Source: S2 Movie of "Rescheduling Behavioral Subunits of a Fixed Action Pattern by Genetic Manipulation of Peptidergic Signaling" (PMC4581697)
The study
The authors ablate, silence or activate groups of peptide-releasing neurons in Drosophila, or change their sensitivity to ecdysis triggering hormone, and observe the behaviour of the animal around pupal ecdysis.

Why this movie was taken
It belongs to the neuron-activation tests. The animal is CCAP-Gal4>UAS-TRPM8: neurons that make the peptide CCAP carry TRPM8, a cation channel opened by cooling. One pre-pupa, with its puparium (outer case) removed, lies in a small pool of halocarbon oil on a Peltier plate, rostral end to the right. It is ordinary colour video through a dissecting microscope, with no fluorescent marker. After 3 min of equilibration, temperature is lowered from 24°C to 18°C; in these experiments it was returned to 24°C after 10 min of observation. Playback is 30x real time. A title card opens the movie; a clock is printed at lower right and runs to about 23.5 min. A letter label appears in at least one frame; the caption does not explain it. No scale bar is given.

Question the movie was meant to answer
Does the animal's movement or body shape change when the temperature is changed, and if so, how and when?

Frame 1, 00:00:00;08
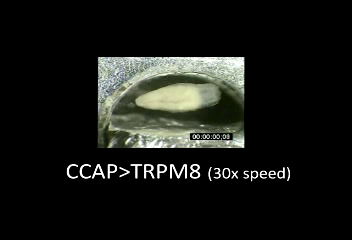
The animal is a *Drosophila* pre-pupa approaching pupal ecdysis, when it sheds its prepupal cuticle, everts the head from inside the thorax and extends its legs and wings. From other work, endocrine Inka cells on the tracheae release ecdysis triggering hormone (ETH). ETH acts on central peptide neurons, including CCAP neurons, some of which also release bursicon and MIPs. These peptides help switch motor circuits from pre-ecdysis contractions to the stronger ecdysis movements, in which body-wall muscles drive haemolymph forward to push out the head. Here, TRPM8 lets the experimenter depolarise CCAP neurons by cooling, testing whether their activity is enough to change the motor program, possibly bypassing ETH timing.

The animal still has a prepupal form: the caudal end tapers, and no distinct everted head or extended appendages can be made out. The opaque trunk is probably packed with fat body, while the translucent rostral end probably holds little of it, a useful contrast if body contents later move forward. A single frame cannot show whether the muscles are active. The clock has just started; if it includes the equilibration, the animal is near 24°C, where TRPM8 should be largely closed and CCAP neurons not artificially driven.

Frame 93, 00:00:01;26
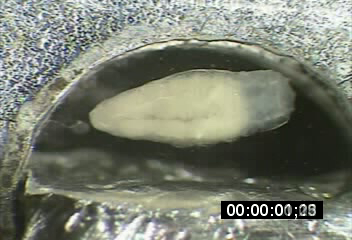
The pre-pupa has not visibly changed. Only about a second and a half of clock time has passed, and allowing for the switch from the title card to the larger view, it keeps the same body proportions, with the opaque trunk giving way to the translucent rostral end at the same place, about three quarters of the way along the body. No contraction wave, shortening or forward shift of body contents can be made out. This stretch is too short to show that the motor circuits are silent, because a slow or intermittent body-wall rhythm could easily fall outside it.

The larger view still shows no everted head or extended legs or wings, supporting the pre-ecdysis reading. The clear rostral end is probably haemolymph and thin tissue beneath the cuticle. Its border with the trunk is a baseline for judging whether later contractions, perhaps driven by CCAP neurons once cooling opens TRPM8, push fat body and fluid forward.

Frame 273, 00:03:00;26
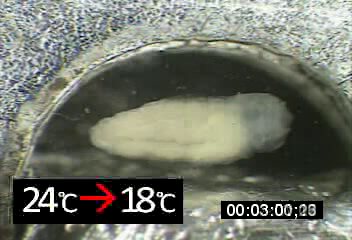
The pre-pupa is nearly still through most of the 24°C equilibration, keeping its prepupal form, but its body-wall muscles are not silent. Around 2:03 the caudal tip draws in slightly and the flank beside it ruffles. Then, between about 2:50 and 2:56, a sharp dent forms in one flank near the middle of the trunk and moves forward, from roughly two-fifths to three-quarters of the way along the opaque trunk from its caudal tip, before the outline fills out again. The body does not bend as a whole.

A unilateral dent that travels forward and only deflects the body wall fits the rolling contraction of natural pre-ecdysis (PMC8331185). Isolated as it is, it could instead be one of the sporadic contractions that come before that phase. Either way, the muscles and their motor circuits can already produce a forward wave while TRPM8 should be mostly closed, so the animal may be close to its own ETH-driven sequence.

The wave is over before the 24→18°C label appears at about 3:00, so cooling and driven CCAP neurons did not cause it. The fat-body border barely moves and no head or appendages emerge. The slow shift of the whole animal across the oil pool looks passive.

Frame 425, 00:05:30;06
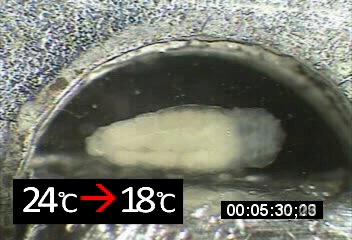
The pre-pupa has not begun ecdysis movements in the first two and a half minutes after the cooling cue. Body length and the fat-body border are almost unchanged, and no head or appendages emerge. The clearest movement comes early: between about 3:25 and 3:45 the flank of the caudal half flattens by a few per cent of body width and then fills out again. This is slower and broader than the dent that rolled forward before cooling, and may be a weak, sustained contraction of the muscles on that side, though a slight roll could contribute. After it the flank stays quiet to 5:30.

The caudal tip changes more lastingly. It narrows into a small knob by 3:24, blunts again, then gradually narrows and turns more translucent by 5:30. Posterior body-wall muscles may be squeezing fat body forward out of the tip, or the tissue may be drawing away from the old cuticle; tilt could contribute.

If the animal is approaching 18°C, TRPM8 should be opening and depolarising CCAP neurons. The full motor response therefore lags, perhaps until the channels open far enough and released peptides have reset the motor circuits.

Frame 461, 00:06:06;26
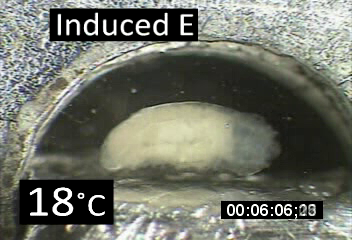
The pre-pupa makes its first strong movement, a slow bend of the whole body. After little change to 5:48, the caudal tip starts to turn down by 5:54 and curls further through 6:06. The opposite flank bows outward, the rostral end tips the same way, and the body shortens by about a tenth end to end. Curvature with both ends drawn toward one side points to longitudinal body-wall muscles contracting more on that side, not passive drift.

The bend begins seconds after the 18°C label, as expected if TRPM8 depolarises CCAP neurons and their peptides engage the ecdysis motor circuit, bypassing ETH timing; cold alone is not excluded here. The authors label it "Induced E", probably induced ecdysis. In normal pupal ecdysis the abdomen swings side to side, so this may be a first swing, but only one direction is seen so far.

The fat-body border has not advanced and no head has everted. The caudal tip broadens again, weakening my idea that its contents were being lastingly squeezed forward.

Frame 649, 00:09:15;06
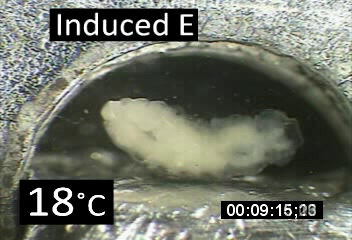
The pre-pupa everts its head on the second stroke of its swing, about a minute after the first bend began. The caudal half is still curled to one side at 6:39. It then whips over to the other side within about 15 s, and the bend travels forward until the rostral end tips up as well. Between 6:51 and 6:57 the blunt clear rostral end pushes out by about 6% of body length and becomes a distinct rounded head, set off from the thorax by a notch, with opaque tissue between two clear side lobes. The thin angular film at its tip is probably loosened old cuticle. In natural pupal ecdysis, a forward-travelling swing squeezes haemolymph into the anterior end and pushes the head out (PMC8331185), and the timing here fits that.

Fat body is carried forward at the same moment: its sharp border breaks up and opaque tissue enters the thorax and the base of the head, and stays there.

Swinging goes on after eversion, reversing at about 7:40 and 8:30, with bends to the same side about 100-115 s apart. From about 8:30 thin bright strands show in the thorax, probably tracheae. Eversion so soon after 18°C is reached strengthens the case for CCAP-neuron drive, but does not exclude cold itself or natural ETH release.

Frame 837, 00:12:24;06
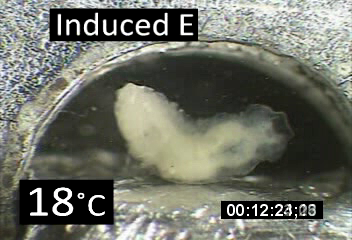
The pre-pupa keeps swinging more than six minutes after the movement began, with no sign of fatigue, although its head is already out. Its caudal half reverses from one side to the other by 9:45, straightens by 10:18, then swings back by 10:48, across by 11:21 and into another deep bend by 12:24. Bends to the same side recur about every 100 s and do not weaken. The inner flank crumples while the outer flank is stretched smooth, as expected if longitudinal muscles shorten on alternate sides. A central rhythm generator, probably held on by peptides from the driven CCAP neurons, would explain such persistence. Natural swinging also continues after head eversion, in a slower form (PMC8331185).

As the bend eases near 11:50, a clear gap opens between the opaque tissue and the smooth covering of the outer flank. The old cuticle is probably loose there, with fluid beneath.

The head is gradually filling: opaque tissue takes up about 16% of it at 9:24 and about 30% by 12:03. Repeated swings are probably pumping haemolymph and fat body forward into the everted head. Extended legs or wings cannot be made out at this magnification.

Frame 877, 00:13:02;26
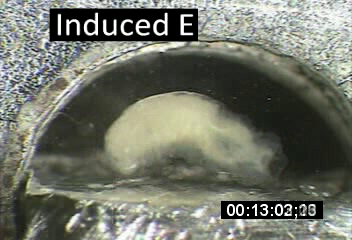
The pre-pupa completes one full reversal of its ecdysis-like swing, which can be followed as a single continuous stroke. The upturned caudal half uncurls slowly to 12:36, then more quickly through a nearly straight posture in the early 12:40s. It passes to the opposite side by 12:50 and deepens into a whole-body arch by 13:02. Longitudinal muscles on one flank are probably relaxing as those on the other shorten: the formerly crumpled flank stretches smooth, and both ends are drawn toward the new inner side. The bend reverses at mid-body about 14 s before it reverses nearer the head, so contraction is travelling forward, as in natural ecdysis swings (PMC8331185). A stroke of roughly 40 s fits the cycle of about 100 s seen earlier in the cold.

The everted head, with its two clear side lobes around a partly opaque middle, rides passively at the front of the arch.

The 18°C label has gone by 13:02, ten minutes after cooling began, probably marking rewarming. TRPM8 should then close, but the plate, tissue and already released peptides may lag, so this stroke says nothing yet about whether swinging needs continued CCAP-neuron drive.

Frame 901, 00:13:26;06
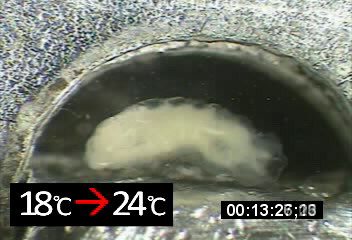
The pre-pupa holds its whole-body arch until about 13:11, then lets it go. The caudal end starts to uncurl slightly by 13:14, then opens faster between 13:18 and 13:26, so that the body regains about a tenth of its end-to-end length. The longitudinal muscles of the inner flank are probably relaxing, while the everted head keeps its shape.

As the bend eases, a row of clear, scalloped pockets opens along the outer flank between the opaque tissue and its smooth covering. This repeats the gap seen at 11:50 and supports a loose old cuticle over fluid. The regular spacing suggests tissue held at points, perhaps segmental muscle attachments.

The 18→24°C label confirms rewarming, and the "Induced E" label disappears by about 13:18, perhaps because the authors score the behaviour as ending. Relaxation fits closing TRPM8 and falling CCAP-neuron drive, but earlier strokes also relaxed before reversing. Only the absence of a counter-swing would separate these.

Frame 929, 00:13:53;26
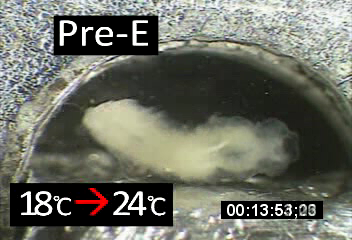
The pre-pupa makes a counter-swing during rewarming, so the relaxation I described last time did not mean the motor rhythm had stopped. The body uncurls slowly to nearly straight by 13:44, then the caudal half lifts quickly to the opposite side by 13:53, a reversal about as long as the previous one. The loose covering of the formerly stretched flank now wrinkles, first near the caudal end, and the bend then deepens at mid-body, as if muscle shortening on that side were spreading forward.

A "Pre-E" label appears around 13:44, probably pre-ecdysis. From other work, that earlier phase pairs a lift of the posterior segments with contractions rolling forward along alternate flanks, which deflect the body wall without bending the whole animal (PMC8331185). This stroke bends the body more than that, so one stroke does not settle the label.

The head is already everted, so if the authors are right the animal is running a preparatory program after the event it normally prepares for. Falling CCAP-neuron drive as TRPM8 closes may have stopped a prematurely induced ecdysis and uncovered pre-ecdysis, perhaps driven by the animal's own ETH.

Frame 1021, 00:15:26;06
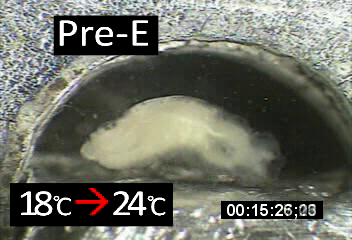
The pre-pupa keeps bending more than two minutes after rewarming began, but the steady cold rhythm has broken up. The caudal half stays raised until about 14:26, and the body then eases through straight into only a weak bow the other way, held to about 14:50. The caudal half is next thrown back to its former side within about six seconds, relaxes by 15:06 and bends to that same side a second time by 15:12. Only then does the body reverse, passing into a strong mid-body arch in about 12 s, by 15:26.

Double bends to one side did not occur at 18°C, where large strokes alternated about every 50 s. These reversals are also several times faster than the roughly 40 s stroke in the cold. Warming alone could speed nerve and muscle, but it would not by itself explain unequal strokes and repeats, which suggest a change in the motor program.

The bends now fold mid-body and the anterior trunk almost together, while the caudal third often stays straight and pointed. That differs from the caudal curl that led the cold swings. Persistent movement despite probable TRPM8 closure suggests natural ETH or lingering peptides sustain it. The everted head is unchanged.

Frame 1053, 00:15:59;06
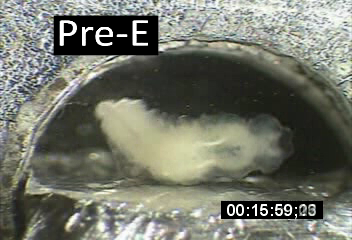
The pre-pupa makes another alternating stroke, so its motor rhythm continues nearly three minutes into rewarming. The arch peaks around 15:30, eases slowly to nearly straight by 15:53, and then the caudal third lifts sharply to the opposite side within about six seconds. Longitudinal muscles on the new inner side are probably shortening mainly in the posterior segments, because the rostral half stays fairly straight. The same side was last raised about 45 s earlier, so this cycle is about half as long as those in the cold.

Wrinkles on this flank appear first near mid-body and spread caudally as it slackens, so the release does not show a forward-rolling wave. The lift itself begins at the caudal end, which would fit either the posterior lift of pre-ecdysis or the start of a swing.

The 18→24°C label disappears by about 15:56, probably because the plate has reached 24°C, while "Pre-E" persists. With TRPM8 likely closed, natural ETH or lingering peptides remain plausible drivers. The everted head is unchanged, and extended legs or wings cannot be made out.

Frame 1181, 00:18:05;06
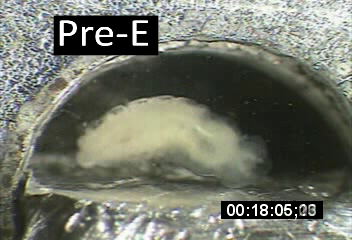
The pre-pupa keeps bending five minutes after rewarming began, but its strokes no longer strictly alternate. At 15:59 the bend lay in the caudal third; by 16:20 it is centred at mid-body, the caudal part has straightened and the rostral end is raised too. Longitudinal muscle shortening on that flank has probably travelled forward on this stroke.

The body arches the opposite way by about 16:38, eases only to nearly straight by 17:23, and arches to that same side again by 17:47 without any counter-swing. This second arch begins forward of the middle, with the caudal half still straight, and only then does the caudal end curl under, by about 17:56. Its bend has spread backward, against the forward wave expected of pre-ecdysis rolling contractions or ecdysis swings. From other work, backward-directed contractions mark the phase after head eversion (PMC8331185), so with the head already out this animal may be mixing programs. By 18:05 the outer flank is scalloped caudally, suggesting that release begins there.

With TRPM8 probably closed for minutes, the animal's own ETH now seems a likelier driver than direct CCAP-neuron activation, though lingering peptides remain possible.

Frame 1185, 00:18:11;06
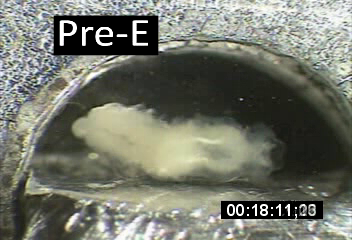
The pre-pupa throws its caudal half to the opposite side in about six seconds, a quick phase in its irregular rhythm. The arch is nearly flat by 18:08, the caudal segments having straightened first, which supports my suggestion that release begins there. By 18:11 the body bends the other way at mid-body, and its end-to-end length recovers by about a tenth as the rostral end levels.

Longitudinal muscle shortening on the new inner flank probably travels forward. The loose covering puckers from the caudal end to near mid-body at 18:08; by 18:11 it is smooth again caudally, and the folds lie closer to the bend. This would suit a rolling, pre-ecdysis-like contraction, though slackening of the previously stretched covering could explain some of the puckering.

The stroke runs the opposite way to the last arch, which itself spread backward, so direction of travel varies from stroke to stroke in this phase. The everted head is carried along without visible change.

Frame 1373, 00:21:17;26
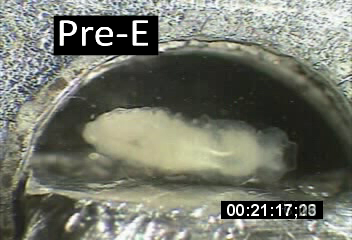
The pre-pupa keeps bending strongly eight minutes after rewarming began, but slowly, and then falls quiet. The bend started at 18:11 first holds, then deepens by about 18:40 until both ends are raised around a sharp mid-body fold. It eases by 19:14 and is almost gone by 19:44. The next arch, to the opposite side, folds the anterior trunk first while the caudal half stays straight; the caudal end curls under only by 20:14. As in the arch near 17:47, bending has spread backward. Such deep bends, with the inner flank crumpled and the outer stretched smooth, show that the longitudinal muscles are still strongly recruited long after TRPM8 should have closed. This adds to the case for natural ETH, or long-lasting peptide action, rather than continuing direct CCAP-neuron drive.

From about 20:35 to 21:17 the body stays extended and nearly straight, its covering scalloped caudally, with no reversal. The rhythm has paused for some 40 s. Arches to the same side were already more than two minutes apart (17:47 to 20:04), so the motor drive is slowing. The clear, loose film still lies in front of the everted head, which now holds much more opaque tissue than soon after eversion.

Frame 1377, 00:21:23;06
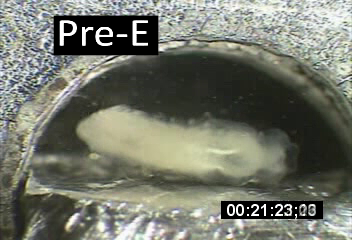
The pre-pupa ends its still spell with a fast stroke, so the rhythm had only paused, or was in the slow phase of a cycle. It hardly changes until 21:20. Within the next three seconds the caudal half slims and lengthens slightly and its tip lifts, while the flank that had bulged flattens and then dips at mid-body. Longitudinal muscles on that flank are probably starting to shorten as the opposite side releases. The slimming may also reflect circumferential tightening, although a slight roll could contribute.

The loose covering, scalloped before the stroke, gathers into fine folds near the caudal end, as expected if the posterior segments on this side contract or slacken first. The long hold followed by a sudden stroke fits the uneven, slow-then-quick movement seen since rewarming. The everted head moves only slightly, since the bend has not yet reached the anterior trunk.

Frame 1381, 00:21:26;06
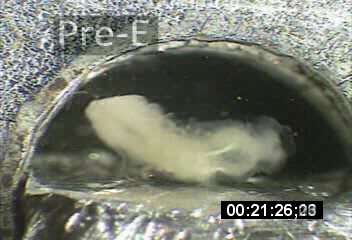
The pre-pupa carries the new stroke into a strong bend within three seconds, its caudal half lifting and its rostral end tipping up the same way around a mid-body fold. The body shortens by about 6% end to end and the outer flank bows out, so longitudinal muscles on the inner flank are probably shortening strongly at mid-body.

The fine folds that lay near the caudal end have smoothed out, and coarser ones now crowd toward the bend. This repeats the sequence at 18:11 and again suggests that shortening travels forward, although the loose covering could simply be gathering wherever the body folds most.

The "Pre-E" label is fading, so the authors probably score pre-ecdysis as ending here. A natural ecdysis phase, with CCAP neurons now recruited by the animal's own ETH, could follow. This stroke alone does not show a switch: it resembles earlier ones. Because the head is already out, head eversion cannot mark the start of that phase in this animal; only the pattern of bending can.

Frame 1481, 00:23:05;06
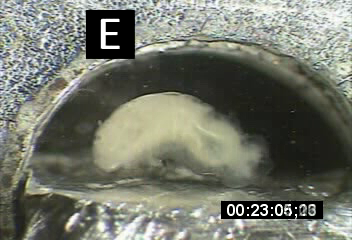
The pre-pupa swings regularly again in what the authors label "E" from about 21:38, probably natural ecdysis, eight to ten minutes after TRPM8 should have begun closing. The bend deepens by about 21:41 until both ends are raised around a crumpled mid-body, is held past 22:00, and is replaced by a full opposite arch by 22:17. The caudal half crosses at about 22:32, is curved to the first side near 22:43, and the opposite arch is back by 23:05. Bends to the same side are 48-62 s apart, faster than the roughly 100 s cycle at 18°C and without the repeats and pauses seen since rewarming.

The strokes also regain the form of the cold swings: the caudal end curls first and the bend reverses at mid-body 7-8 s before it does nearer the head, whereas under "Pre-E" the two regions mostly turned within a few seconds of each other. A forward-travelling swing is what ecdysis proper uses (PMC8331185).

If the labels are right, direct CCAP-neuron drive induced this program early, its removal let pre-ecdysis run, and the animal's own ETH has probably now recruited those neurons naturally. Posture alone cannot identify the neurons. The head is long since everted, so these swings come after the event they normally produce.

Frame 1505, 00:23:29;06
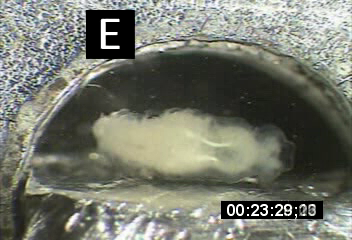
The pre-pupa completes another ecdysis-like reversal, so the rhythm labelled "E" is still running as the movie ends. The arch eases slowly to 23:17 and then opens to nearly straight by 23:23, the body regaining almost a fifth of its end-to-end length. By 23:29 the caudal tip has turned toward the opposite side. This takes about 24 s, half of the 48 s cycle I estimated. Longitudinal muscles in the posterior segments are probably shortening first: folds of the loose covering are densest there, though slackening adds to them.

Two bright strands flank the midline, perhaps tracheal trunks. With the two clear lobes of the everted head on either side of its opaque middle, this suggests a dorsal or ventral view and true side-to-side swings. Opaque tissue now fills more than half of the head, and a clear film, probably old cuticle, still lies in front of it. Extended legs or wings cannot be made out.

Overall, swinging and head eversion began within about a minute of each other once 18°C was reached, and "Pre-E" followed "Induced E". That order suggests CCAP-neuron drive triggered ecdysis out of sequence, though this movie alone cannot exclude a direct effect of cold.

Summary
CCAP neurons release peptides that, from other work, help switch the pre-pupa's motor circuits into ecdysis when ETH arrives. Here cooling opens TRPM8 to drive them artificially. At 24°C (0:00-3:00) the animal was nearly still, apart from a single dent that rolled forward along one flank at about 2:50-2:56, before cooling; it resembles a natural pre-ecdysis contraction. Cooling brought little until the 18°C label. Seconds later, at about 5:51, longitudinal body-wall muscles began a strong bend, labelled "Induced E". On the next stroke, at about 6:54-6:57, the head everted and opaque tissue, probably fat body, moved forward with it. Swinging then continued through the cold period with a regular cycle of about 100 s while the head slowly filled. Rewarming from 13:02 did not stop the bending but made it irregular ("Pre-E", 13:44 to 21:26), with repeated bends to one side, some arches spreading backward, and a pause around 20:35-21:20. Regular, forward-travelling swings with a cycle of about 50-60 s followed ("E", from about 21:38) and were still running at 23:29. Extended legs or wings could not be made out. The animal's own ETH probably sustained the later phases.

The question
Yes: movement and body shape both change after cooling. Large movement is absent until 5:48, the body bends from 5:51, and the head is out by 6:57, about a minute later (9:15 shows it clearly). Returning to 24°C does not restore stillness, but it changes the pattern: a steady 100 s alternation gives way to uneven bends (15:26, 18:05) and then to faster regular swings (23:05). The phases differ in more than their labels. In the cold and under "E" the bend passes from mid-body toward the head with a lag, typically about 12 s and 7-8 s respectively; under "Pre-E" the two regions mostly turn within a few seconds. One animal, without a cooled control lacking TRPM8, cannot separate CCAP-neuron drive from cold or coincident natural ETH release, and the rolling dent before cooling shows it may already have been near its own ecdysis.

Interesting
1. Pre-ecdysis appears to follow, not precede, induced ecdysis and head eversion. Driven CCAP neurons may override an earlier program without advancing the ETH-set clock. I am fairly sure of the order, less of the cause. Blocking ETH release, or silencing CCAP neurons after rewarming, should remove the later phases; calcium imaging could time natural recruitment.

2. Head eversion takes only seconds, on the second stroke, yet the head goes on filling: opaque tissue takes up under 10% of it at 7:45, about 30% at 12:03 and over half at 23:29. Eversion may need only one strong pressure pulse, with later swings packing the head. In the companion movie, where the neurons targeted by Pburs-Gal4 are driven instead, fat body moves forward more than four minutes after induced swinging begins, and its caption suggests weaker swings delay eversion. I am confident of the eversion, less of the pumping; measuring haemolymph pressure against stroke strength would test it.

3. Bright strands show in the thorax from about 8:30, often as a pair beside the midline. They may be tracheal trunks or old tracheal linings, which natural swings help to extrude (PMC8331185). I have low confidence; a tracheal fluorescent marker and higher magnification would identify them.

